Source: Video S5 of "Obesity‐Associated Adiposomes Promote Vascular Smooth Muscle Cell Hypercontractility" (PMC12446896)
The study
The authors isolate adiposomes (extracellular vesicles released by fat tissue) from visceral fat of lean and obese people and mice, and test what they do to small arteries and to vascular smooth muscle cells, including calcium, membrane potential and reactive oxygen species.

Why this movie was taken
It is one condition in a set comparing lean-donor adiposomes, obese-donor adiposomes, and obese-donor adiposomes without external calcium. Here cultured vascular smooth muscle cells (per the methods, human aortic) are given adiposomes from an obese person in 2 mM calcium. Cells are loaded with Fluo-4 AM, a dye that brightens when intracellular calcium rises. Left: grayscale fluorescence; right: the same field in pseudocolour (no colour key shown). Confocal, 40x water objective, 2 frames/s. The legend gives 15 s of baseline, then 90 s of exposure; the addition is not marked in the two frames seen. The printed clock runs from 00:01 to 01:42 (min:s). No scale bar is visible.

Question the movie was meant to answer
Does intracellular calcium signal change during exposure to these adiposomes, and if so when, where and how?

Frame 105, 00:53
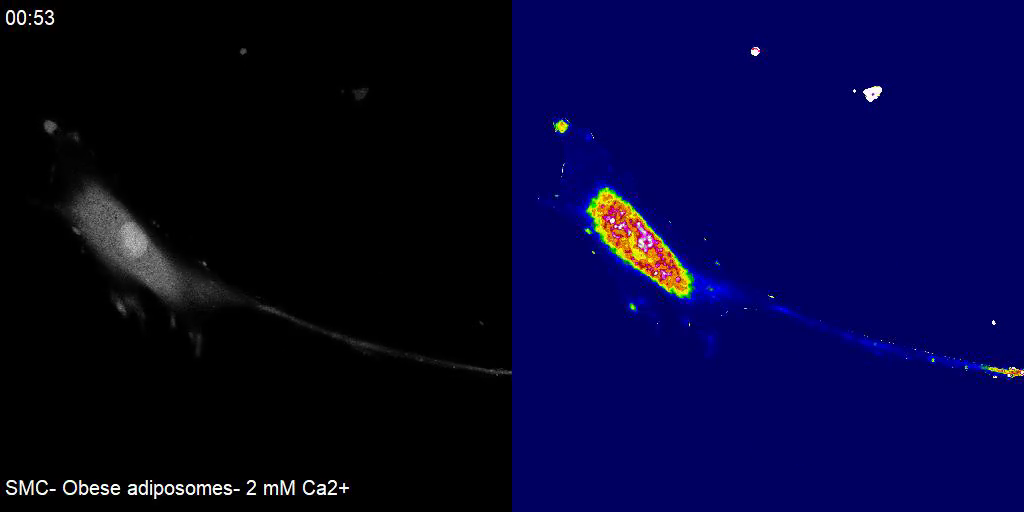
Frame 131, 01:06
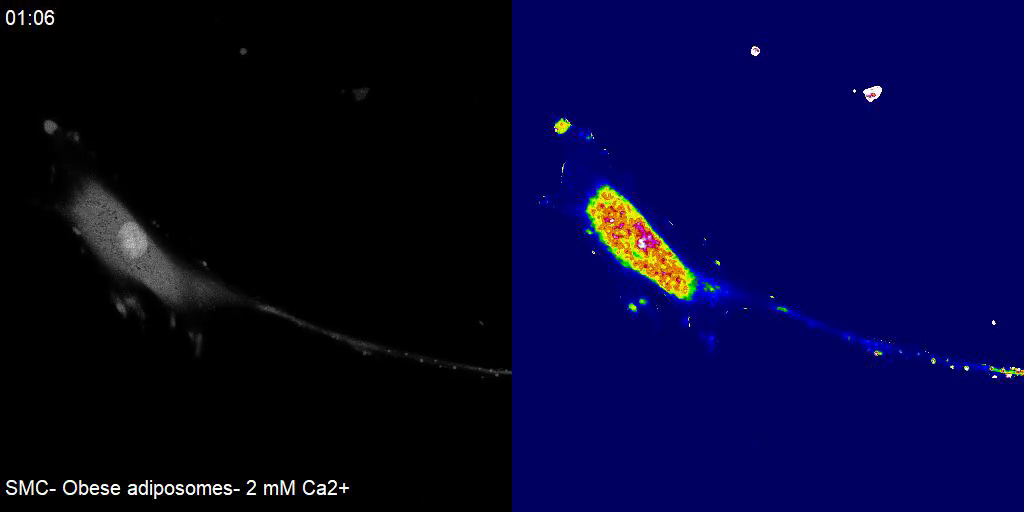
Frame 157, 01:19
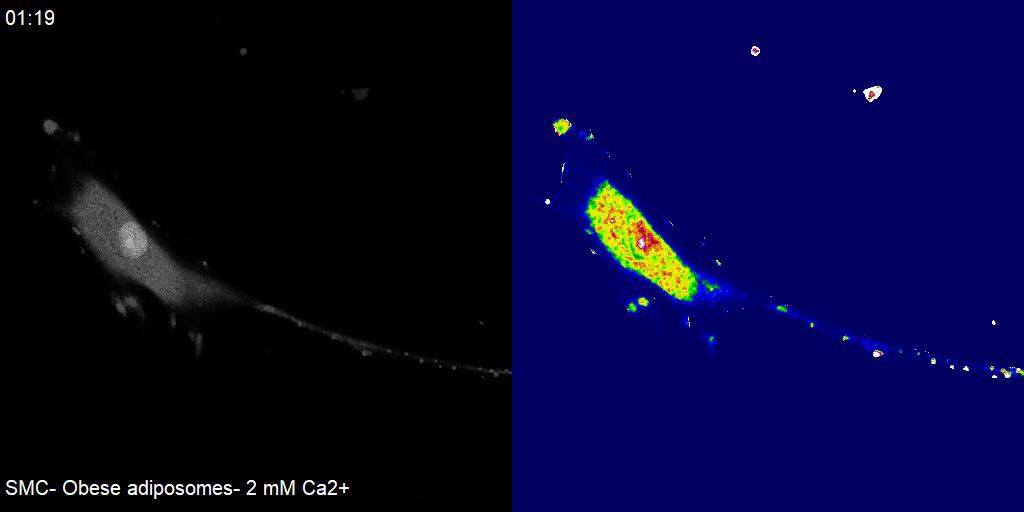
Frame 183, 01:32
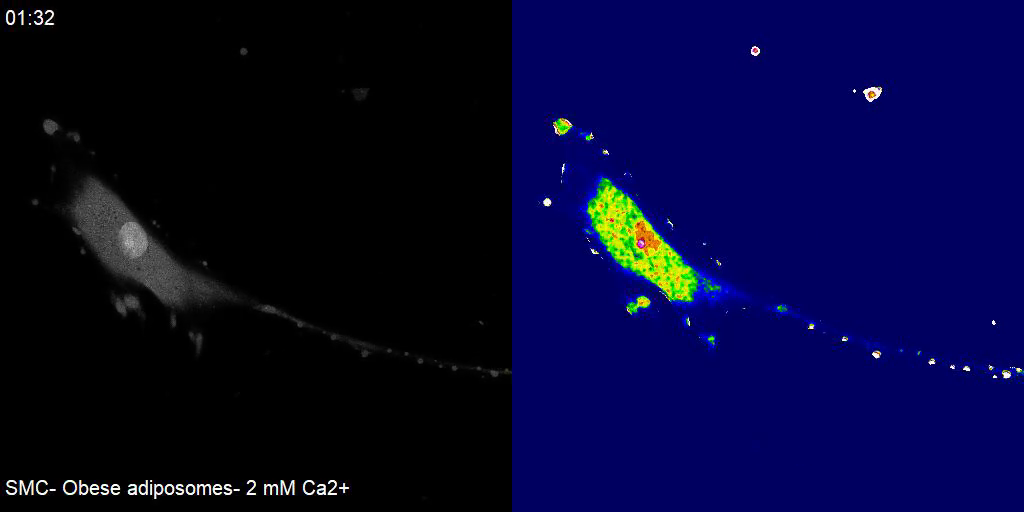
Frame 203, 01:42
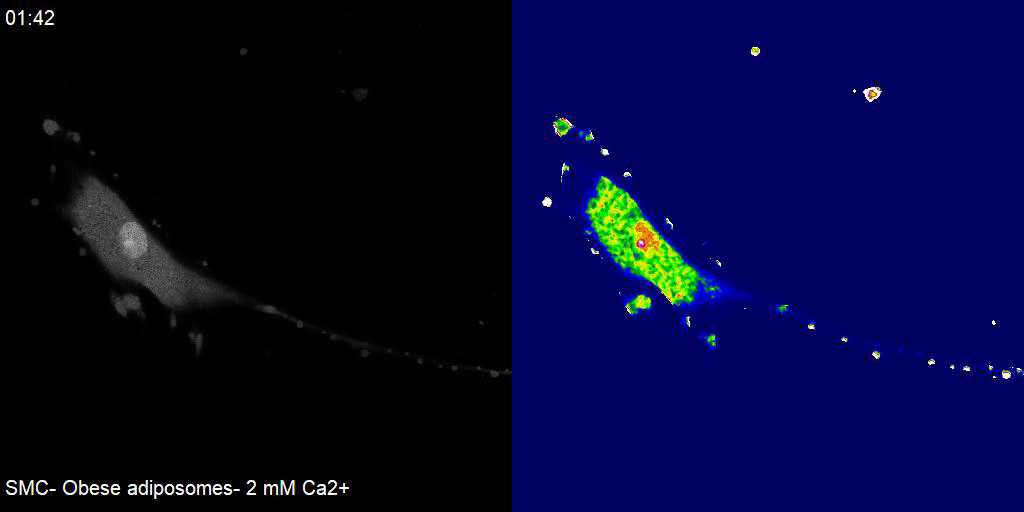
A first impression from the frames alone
The smooth process breaks into a row of fixed, growing beads after the calcium peak. Seen: the process is a continuous shaft through the rise and peak. From about 00:48 bright points appear at fixed places, then round up and widen while the shaft between them fades, and by 01:42 it is mostly a row of separate bulbs. Some bulge from one side. Beading starts about 13 s after the peak, while the body signal is still about doubled. Inference: this could be a pearling instability, in which a thin membrane tube beads when cortical or microtubule support weakens or membrane tension rises, or a row of blebs. Calcium-driven loss of cortex, osmotic swelling, added lipid from vesicles and light damage all remain possible. The lean-donor companion cell grew margin bulbs without a calcium rise, so calcium may not be needed. Regular pearling of the long process would be a separate effect from marginal blebbing.

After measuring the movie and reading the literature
Muscle cell's long arm sprouts round beads
In one filmed vascular muscle cell given fat-derived vesicles, the long arm turned from a smooth shaft into a row of about ten stationary round bulges soon after a calcium surge, probably blebs of the membrane, though what caused them was not tested.

No movie here can show why the beads form: there is one cell per condition and no vehicle, reduced-light, z-stack or volume-dye control. What follows is what was seen.

A vascular smooth muscle cell given obese-donor adiposomes shows a calcium rise from about frame 55 (00:28), while its long process is still a smooth shaft. In the straightened kymograph, bright points then appear at fixed places and widen. Of ten clear beads, eight begin in frames 100-129; two are dated later. In the outer segment the shaft loses 67% of its signal and the bead areas 17%, so the bead share rises from 37% to 60%. The beads keep signal rather than gain it, and a faint shaft survives. The field does not drift. The first reader's observation holds.

Their form is less certain. Four of ten beads are clearly off the shaft axis, which with similar spheres on short protrusions and the body margin favours blebs. The other six lie on the axis or within 2 px, and spacing is more even than random, which favours pearling. I put blebs at 0.55 and pearling at 0.25. Loss of focus could add to the shaft dimming, since the segment loses 47% of its signal while the body does not.

Two of five other movies form new blebs or beads. The DIO cell beads along its process with or after its calcium rise. The lean cell goes from 0 to 10 new spots, mainly at the margin, while its signal slowly falls, so margin blebs do not need a whole-cell calcium rise. The SD cell is marginal. The two zero-calcium cells form no clear new beads, but both are already beaded or blebbed at frame 1, so they are weak controls and show that this look can precede the recorded exposure.

Fig 5B shows the dots, and I found no description of a shape change in the passages searched. Fig 5D and 5E plot late-rising traces. Of nine ROI boxes I sampled in Fig 5B, one rises strongly late, to +3.1 at 99 s, beside a newly formed sphere. Its baseline is only 2.6 grey levels and I could not match boxes to traces, so bleb growth read as calcium is a possibility for that site, not shown. The three boxes on the process fall late.

The nearest opened paper, PMC7817837, already links calcium to bleb growth in carcinoma cells; PMC3918691 links ionomycin to rapid membrane budding. New here is only the setting. Vehicle with equal light, a calcium-insensitive dye and z-stacks would decide.

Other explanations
1) Pearling of the membrane tube, about 0.25. For: 6 of 10 beads on or near the axis; spacing about 7 shaft radii, in the range usually quoted for pearling (established knowledge, not opened); fairly even spacing; signal kept in beads while the shaft dims. Against: 4 of 10 clearly off axis, one pair 6 px apart, spheres also on the margin.
2) Focus change or an undulating shaft leaving the plane, about 0.12. For: segment total falls 47% from frame 91 to 203, while the body does not fall (22.7 to 24.5). Against: round outlines appear outside the original shaft (s=114), xy drift zero. Not testable without a z-stack.
3) Local calcium or dye-filled organelles without shape change, about 0.05. Against: new round outlines where there was no signal before.
4) Adiposomes sticking to the process, about 0.03. Against: 2-4 um size and gradual growth in place.
Cause, separate from form: calcium entry, adiposome lipid, light plus dye, or solution change. One cell per condition cannot rank them. Both 0 mM Ca cells were already beaded or blebbed at frame 1, so this look can arise before or without the recorded exposure.

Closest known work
Nearest opened: PMC7817837 (passages). In DLD1 carcinoma cells calcium is higher in expanding blebs and a calcium ionophore prolongs expansion and enlarges blebs. Same: calcium with bleb growth. Differs: cycling blebs on carcinoma cells. What is left as new: only the setting, a row of non-retracting beads on the existing process of one vascular smooth muscle cell during vesicle exposure, and its possible entry into fixed ROIs.
PMC3918691 (opened in passages): ionomycin disrupts actin in lymphoma cells; light scatter, the microparticle readout, starts to rise within 50 s. Differs: suspension cells, no process imaged.
Not opened, abstract or opening only: PMC11706780, axon pearls-on-a-string explained by membrane mechanics; PMC4490561, beads-on-a-string in apoptotic monocytes; PMC3443220, blebbing in HEK293; PMC11853634, mitochondrial pearl-necklace from phototoxicity.
PMC12446896 (source, opened): shows the dots, no discussion found.

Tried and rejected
First new-spot count was dominated by noise in the bright body; replaced by a count outside an eroded body mask, which still responds to brightness steps. Two centreline fits failed, redone in a check. Windows meant for debris and lower protrusions in a check fell on blank pixels, so no focus control came from them. Onset order along the process: not significant. The 3 ROI sites on the process fall late, so the ROI concern does not apply there. The search for light-induced blebbing returned nothing close, which is not evidence against light damage. Not done: bead width against time, a spacing null with bead-size exclusion, opening S9.

